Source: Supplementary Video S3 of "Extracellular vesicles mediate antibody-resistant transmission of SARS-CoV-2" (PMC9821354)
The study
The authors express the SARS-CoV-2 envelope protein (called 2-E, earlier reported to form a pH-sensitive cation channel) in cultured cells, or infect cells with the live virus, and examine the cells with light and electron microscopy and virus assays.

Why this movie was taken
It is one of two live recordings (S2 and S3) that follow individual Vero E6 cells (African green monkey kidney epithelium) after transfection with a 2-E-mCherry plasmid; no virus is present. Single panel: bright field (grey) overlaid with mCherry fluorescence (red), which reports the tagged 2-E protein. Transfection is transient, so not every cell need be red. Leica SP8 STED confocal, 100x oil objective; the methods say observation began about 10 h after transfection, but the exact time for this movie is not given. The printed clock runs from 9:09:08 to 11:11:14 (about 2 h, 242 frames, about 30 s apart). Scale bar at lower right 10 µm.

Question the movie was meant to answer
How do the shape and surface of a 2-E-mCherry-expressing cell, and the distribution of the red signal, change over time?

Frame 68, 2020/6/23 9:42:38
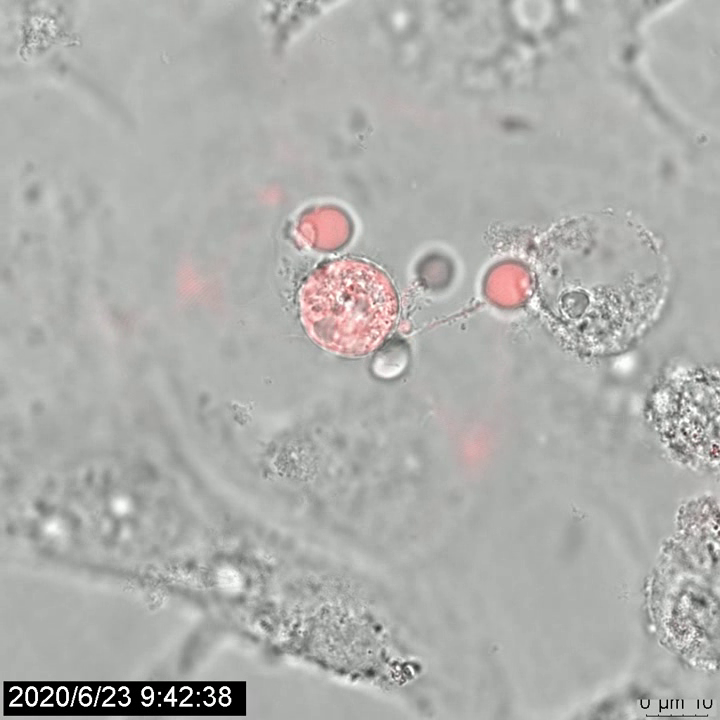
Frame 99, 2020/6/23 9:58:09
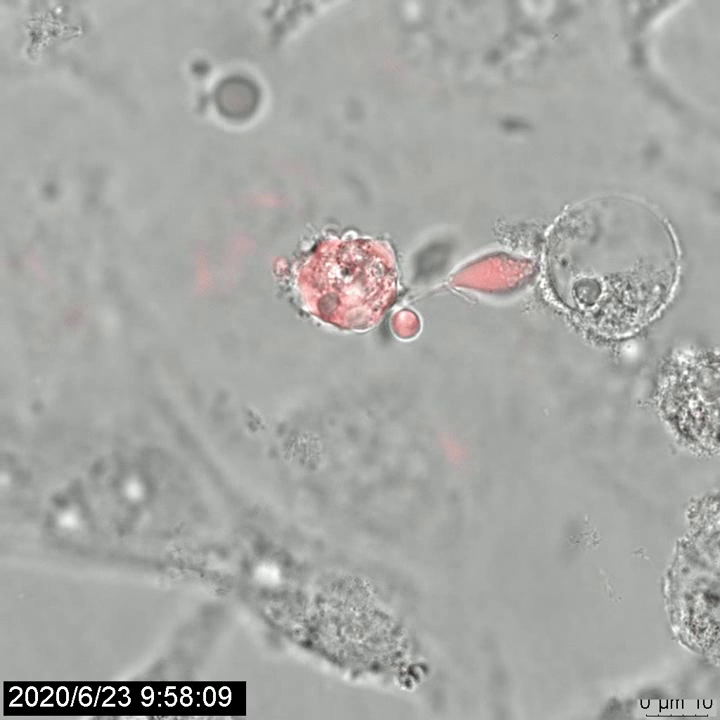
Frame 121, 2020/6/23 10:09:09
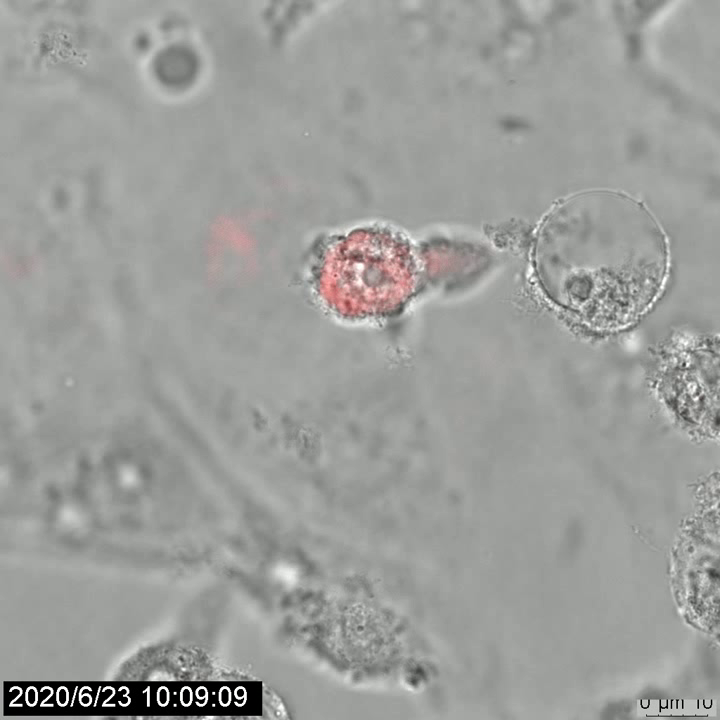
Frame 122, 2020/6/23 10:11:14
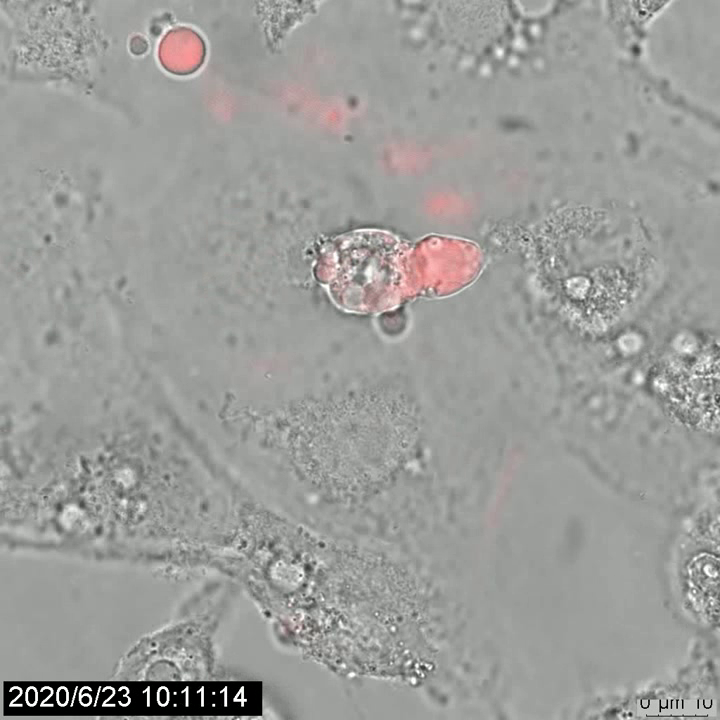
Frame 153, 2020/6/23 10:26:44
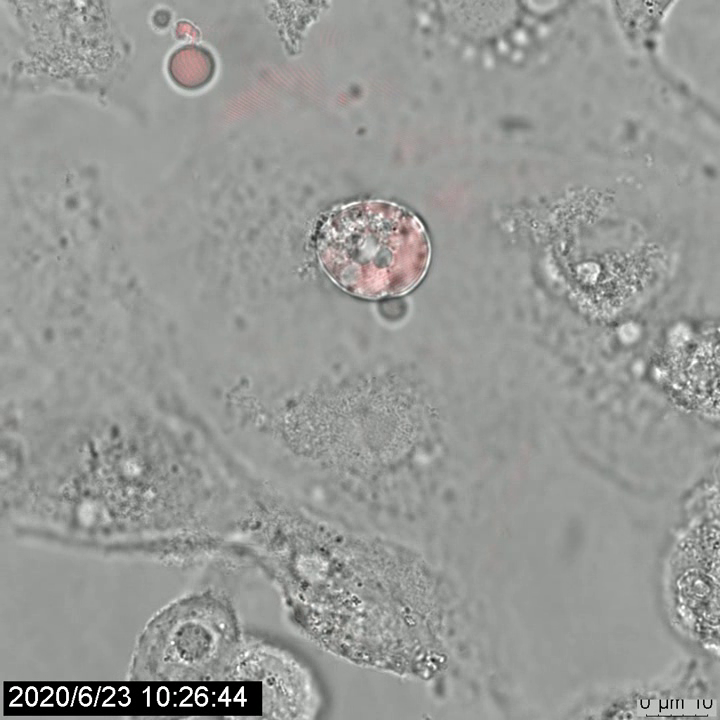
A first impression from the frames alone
A bleb drawn far out on a thin tether returns and is taken back into the cell. Seen: the largest bleb leaves the surface, hangs on a beaded tether about 14 µm long, comes back from about 10:00, and shares a broad labelled base with the body at frame 122. By frame 153 the pair is one nearly round cell. Known: ordinary blebs retract within minutes while broadly attached, and dying cells can shed large blebs. Inference: long tethering followed by recovery is unusual. It implies a membrane connection that stayed open or re-opened, and raises the possibility of partial recovery rather than steady disintegration. Passive membrane tension could also do it, so retraction does not prove the cell is alive.

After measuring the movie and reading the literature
Tethered bleb pulled back into its own cell
In one cell, one large bubble of cell contents moved about 14 µm away on a thin thread, was drawn back, and appeared to merge with the cell it came from, an event that the paper itself shows and describes in a supplementary figure.

The first reader saw a real event, in one bleb of one cell, and the paper already reports it.

A Vero E6 cell expressing 2-E-mCherry carries four large blebs that can be followed. From about frame 53 the largest moves off and by frame 64 hangs on a straight, beaded tether. The gap reaches about 14 µm, and the bleb rests beside a vacuolated neighbour until about frame 92. The other three are not seen to return: one floats away, one is lost above focus, one is still outside at frame 153.

Return begins at frames 92-95, a little before 10:00. The bleb is drawn into a spindle, its near end advancing while its far end stays at the neighbour. At frame 103 the tether base becomes a wide red lobe and the body shifts without stage movement. The cleft between lobe and bleb then fades over frames 106-115, but both are out of focus and focus was worsening, so this is weak evidence.

A 125 s pause and refocus separate frames 121 and 122. The distal tip lies at about x485 before and x484 after, so the lobe seen next is very likely the same bleb, perhaps with the near lobe included. Lobe and body then share one outline without a visible septum, and the whole rounds up by frame 153. Simple overlap is unlikely, though not excluded without a z-stack.

The best explanation is that the bleb was pulled back along its tether and rejoined its cell. Whether the neck stayed open, and what pulled, are untested: there is no membrane marker, photobleaching, myosin inhibitor or viability dye. Fitted bleb volumes show no consistent draining and the body-volume test failed. Recovery is not supported, since the cell stays round and vacuolated to the end. The later loss of red is shared by a free vesicle, so it carries no biology.

None of the two other movies opened shows full take-up. In S2 a tethered cluster is drawn up to a cell but beads stay outside; S1 shows no return at coarse sampling.

Supplementary Fig. S5c follows this very bleb, and its legend says it was pulled back by the elastic rope and fused with the original cell. Fig. 1d 'Fusion' matches the same event. What remains is a refinement: the main text takes fusion as implying traffic to other cells, whereas this example is a return to the mother cell. Photoactivation in the bleb and a membrane marker would show whether the neck ever closed.

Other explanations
1) Sealed vesicle that then fused with its mother cell (the paper's word is fused): about 22%. For: vesicles fuse with each other in S2. Against: a tether is visible until frame 102 and its base fills with red at 103. 
2) The final lobe is another bulge: about 8%. For: a separate near lobe appears at frame 103. Against: distal tip is continuous across frames 105-145. The final lobe may contain both. 
3) Overlap in projection: about 4%. Against: one smooth outline that rounds up in focus, frames 122-153; not fully excluded without a z-stack. 
4) Stage drift or display artefact: about 1%; frame-to-frame background shifts in the tested pairs are about 2 px or less except at the 121-122 refocus. 
5) Cell recovery (a separate question from 1-4): below 10%; no re-spreading, no viability dye.

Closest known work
Nearest: PMC9821354 (the source; opened, passages, Fig. 1, S2, S5): same event, same cell, same reading (elastic rope, fusion with the original cell). Left as new: only the measurements and the detail of how the return proceeds, not the event. 
PMC4490561 (opened, passages): apoptotic monocytes form beads-on-a-string protrusions, often sheared off; beaded tether similar, return not seen in the passages read. 
PMC4632591 (opened, passages): ordinary blebs retract over 1-2 min by cortex and membrane; here the bleb stays out for tens of minutes on a tether. 
PMC10329692 (opened, passages): neuronal cells recover after blebbing when ethanol is removed; this cell shows no recovery. 
PMC3211838 (abstract only, not opened): mechanics of vesicles joined by a lipid nanotube, synthetic.

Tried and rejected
Automatic body outline for volume gain: took in neighbours and haloes, discarded. Bleb volume from fitted axes: no consistent change, no support for draining. Red intensity as content mixing: rejected, a free vesicle dims in parallel. Cleft measurement: kept only as weak evidence, since focus was worsening. Frame differences: the 121-122 break is the only clear one in the interval tested. Literature searches found no closer match than the source.

